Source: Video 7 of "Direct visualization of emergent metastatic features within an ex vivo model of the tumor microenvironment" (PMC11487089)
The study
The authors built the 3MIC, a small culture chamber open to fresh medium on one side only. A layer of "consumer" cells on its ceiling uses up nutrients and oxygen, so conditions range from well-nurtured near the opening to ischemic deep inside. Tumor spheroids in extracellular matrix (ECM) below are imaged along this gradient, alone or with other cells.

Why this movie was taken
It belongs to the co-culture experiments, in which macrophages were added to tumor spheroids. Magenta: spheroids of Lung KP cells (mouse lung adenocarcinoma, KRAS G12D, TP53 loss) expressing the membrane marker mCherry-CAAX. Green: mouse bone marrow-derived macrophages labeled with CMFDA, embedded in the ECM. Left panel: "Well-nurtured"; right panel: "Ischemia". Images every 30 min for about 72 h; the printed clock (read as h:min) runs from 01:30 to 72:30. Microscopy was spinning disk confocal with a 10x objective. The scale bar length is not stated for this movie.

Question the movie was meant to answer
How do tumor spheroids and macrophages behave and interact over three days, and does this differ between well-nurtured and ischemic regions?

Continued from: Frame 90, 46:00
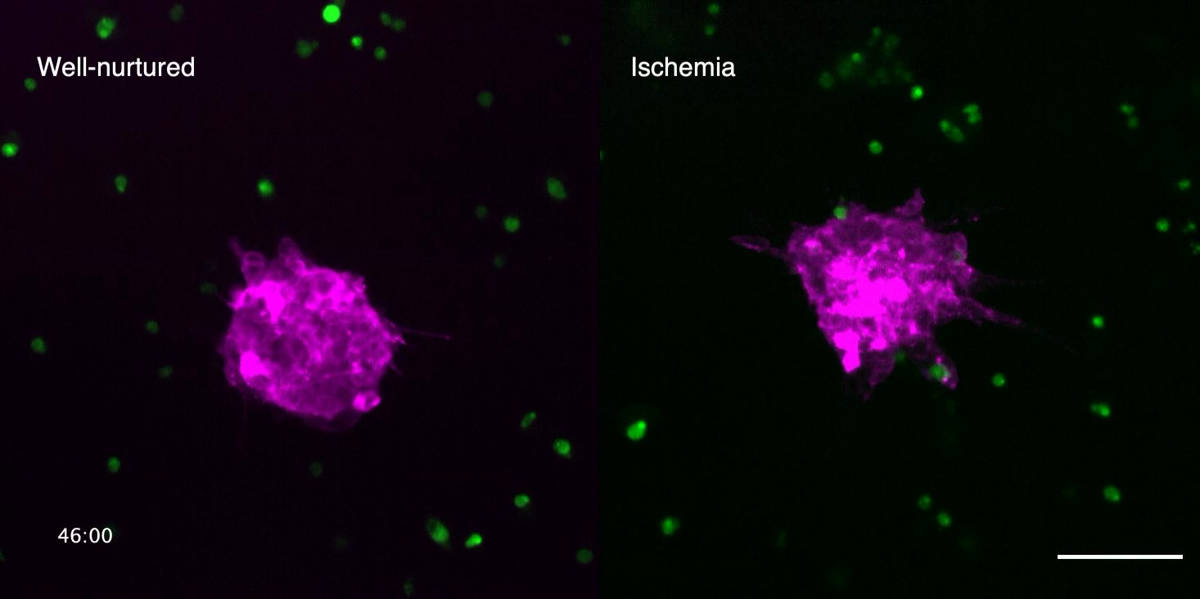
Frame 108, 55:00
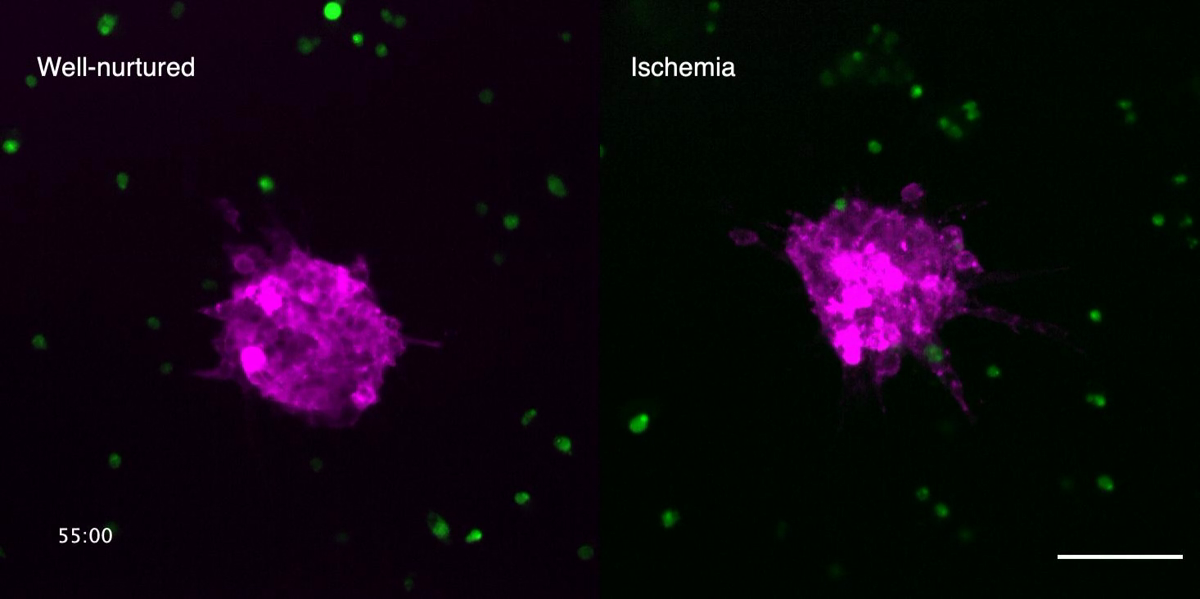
The ischemic tumor cells now appear to be breaking free. The cell at the corner opposite the flank stretches outward by 49:00, its neck fades, and by 55:00 it is a rounded mCherry-CAAX-outlined body apart from the spheroid. The upper-margin bud elongates, then rounds up by 53:30 with a gap behind it. Thin tethers could be too dim or out of focus to see.

The lower-flank process shoots a long filament past its macrophage by 49:00–50:30, partly retracts, then thickens. That macrophage moves inward roughly twice as far as its neighbor, toward the base of the process. Another macrophage, lodged in the cleft beside it, is now overlapped by the advancing margin. Other ischemic macrophages below and beyond the flank shift inward while those above barely move, which fits tumor cells pulling on the ECM at least as well as recruitment.

The well-nurtured spheroid is losing cohesion too: in its first protrusive sector a filament gives way to faint, cell-sized bodies extending outward by 53:30, and new spikes appear nearby. The thin process that touched a macrophage retracts by 47:00, while from 53:00 a straighter one lower on that side grows toward another macrophage. Ischemia therefore seems to bring invasion earlier and at more sites, without being required for it.

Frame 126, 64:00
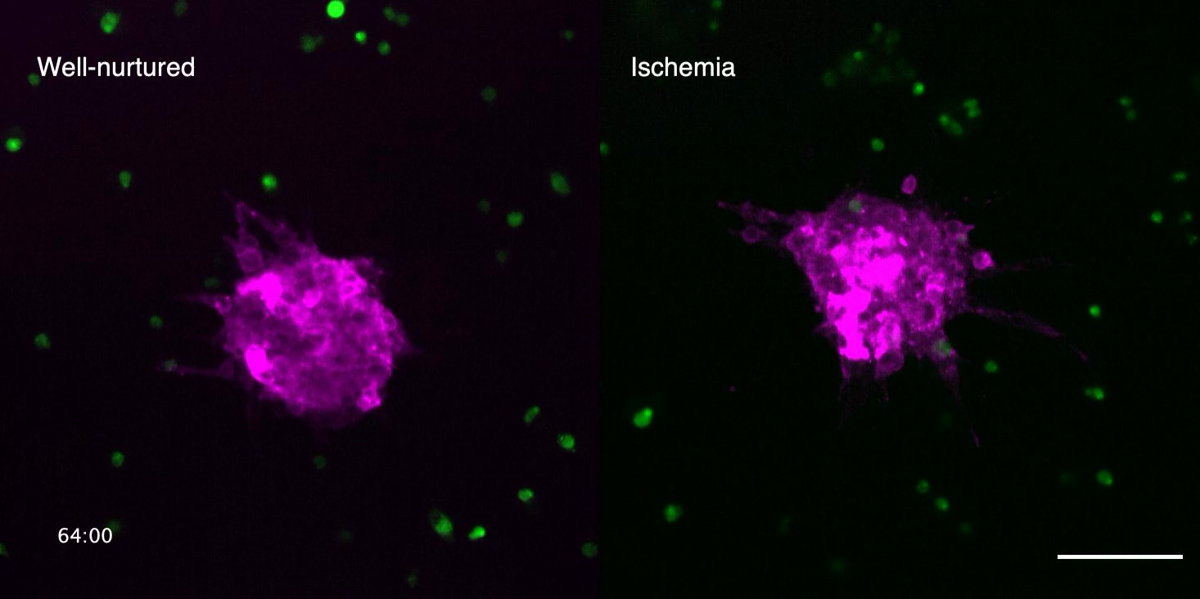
The ischemic tumor cells are forming an invading strand rather than scattering. Beside the rounded cell at the corner opposite the flank, neighbors push out from 58:00, and by 64:00 they form a strand with a fine leading process reaching past it. That cell barely advances, so my "breaking free" was too strong: it may be part of this group. The separate upper-margin body shrinks without migrating, which fits an extruded, perhaps dying, cell. Another cell rounds up at the upper flank.

The lower-flank process retracts by 58:00, then sends out a longer, thinner filament, while its macrophage stays at the base. The upper-margin macrophage shifts inward more than its neighbors and now overlaps the mass, consistent with incorporation or lying at another depth.

In the well-nurtured region, the faint bodies now appear as an attached, tapered strand, so invasion is collective there too. One process reaches a nearly stationary macrophage by 56:00, extends past it by 57:00, and still overlaps it at 64:00. This is the first contact there to last, and the tumor cell made the approach. The opposite flank filament retracts by 61:00.

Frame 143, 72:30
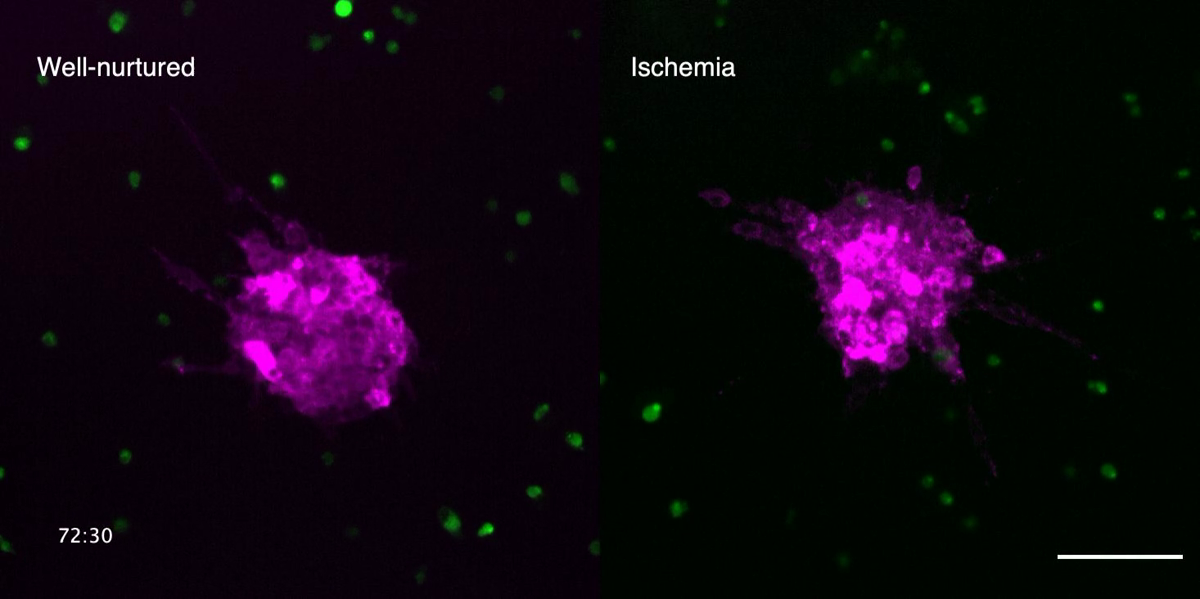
The ischemic tumor cells now send a cell body to the front of the strand opposite the flank. The leading process swells from 67:00–68:30, and by 72:30 an oval, mCherry-CAAX-outlined cell sits at the tip with a gap behind it; a thin tether may be too dim to see. The lower-flank filament already reaches farther by 68:00, then its shaft dims, leaving a brighter outer segment at 72:30, while its macrophage stays at the base. The upper-margin body elongates and edges outward, weakening my reading that it was dying. Inside, the bright mass separates into rounded cells, perhaps through rearrangement, division or death.

The well-nurtured tumor cells are catching up: one strand sends out a very long, thin process from 67:00, and a neighboring one lengthens, thickens and passes alongside a macrophage from about 70:00. The process that met another macrophage still overlaps it at the end.

Macrophages there shift almost uniformly in this interval, as drift would. Ischemic ones converge slightly from several sides, still consistent with ECM pulling, and none arrives newly at the spheroid. Over three days, ischemia goes with earlier, more widespread invasion, without showing that macrophages drive it; this is one spheroid per condition.

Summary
Lung KP spheroids balance cell-cell cohesion against protrusion into the ECM, and here both conditions drift toward invasion at different rates. Both spheroids start compact (01:30), though the ischemic margin already bears a short process. Its edge grows more ragged by 05:30, next to a macrophage, and it sends a tapered flank process into matrix by 17:00, with no labeled macrophage touching it. By 30:00 several sites extend and retract filaments, probably actin-driven probing. A cell body swells within one process from about 32:00, a strand forms by 64:00, and an oval cell lies at its tip at 72:30. A fine tether may be invisible, so full detachment is unproven.

Both spheroids enlarge to a similar degree. The well-nurtured one stays smoother for longer: fine processes by 23:00, longer ones mainly in one sector by 30:00, and attached strands and a very long process by 64:00–72:30.

Macrophages mostly remain rounded and scattered. In ischemia about six come to touch or overlap tumor cells, several ending within the spheroid outline; in the well-nurtured region none does so, but tumor processes reach a few from 46:00.

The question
The movie answers this partly. Tumor behavior differs: the ischemic spheroid protrudes earlier and at more sites (compare 17:00, 30:00 and 46:00), although well-nurtured cells also invade by 72:30. Ischemia therefore goes with faster, wider invasion but is not required for it. In the study's companion movie of Lung KP spheroids, described without macrophages (Video 1), the ischemic spheroid likewise sends out processes earlier and at more sites, so macrophages are probably not needed for this difference.

Interactions are clearer in ischemia. One macrophage enters the early bud (08:00–17:00), another settles at the base of a corner process that began as it arrived (22:00–25:00), one moves to and fro over a flank lobe (30:30–37:00), and a lower-flank process repeatedly extends around another from 36:00. In the well-nurtured region, one process reaches a macrophage at 56:00 and stays on it to the end. Other protrusions grow without labeled contact, and there is no clear mass recruitment. About five macrophages started close to the ischemic spheroid and only one close to the other, so uneven seeding may explain much of the contact difference. With one spheroid per condition, overlap in depth, and no matched macrophage-free control in this movie, it cannot show whether macrophages speed or slow invasion.

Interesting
1. Tumor cells extend and retract processes for hours, and at the corner opposite the flank a cell body follows about ten hours after the first process. Probing may prepare a track for a leader cell. The sequence is fairly clear, but the track is a guess. Test with an F-actin reporter, matrix imaging, and Arp2/3 or protease inhibitors.

2. With drift removed, ischemic macrophages end about 14% nearer the spheroid's center from all sides, against about 5% in the well-nurtured region, where most of it happens before 23:00. Their step-by-step motion suggests the ECM carries them. Glioblastoma spheroids draw in distant collagen even before their cells migrate (PMC11069407), but here far macrophages move about as much as near ones, so contraction of the whole gel is also possible. Active attraction is not excluded: macrophages can migrate toward a pulling source in collagen from hundreds of micrometers away (PMC6478854). Confidence in the inward motion is fairly high, in its cause low. Test by embedding inert beads with macrophages, with and without a spheroid, and inhibiting tumor contractility.

3. Macrophages beside ischemic protrusions become restless: the one at the flank lobe (30:30–39:00) and the one at the lower flank (39:00–45:30) shift back and forth in steps several to over ten times those of distant macrophages, yet stay with their partner. This could be lasting adhesion, sampling of the tumor cell, or local guidance. Confidence is good for the motion and low for true contact. Test with high-resolution z-stacks, a durable macrophage membrane label, and laser ablation of that macrophage.

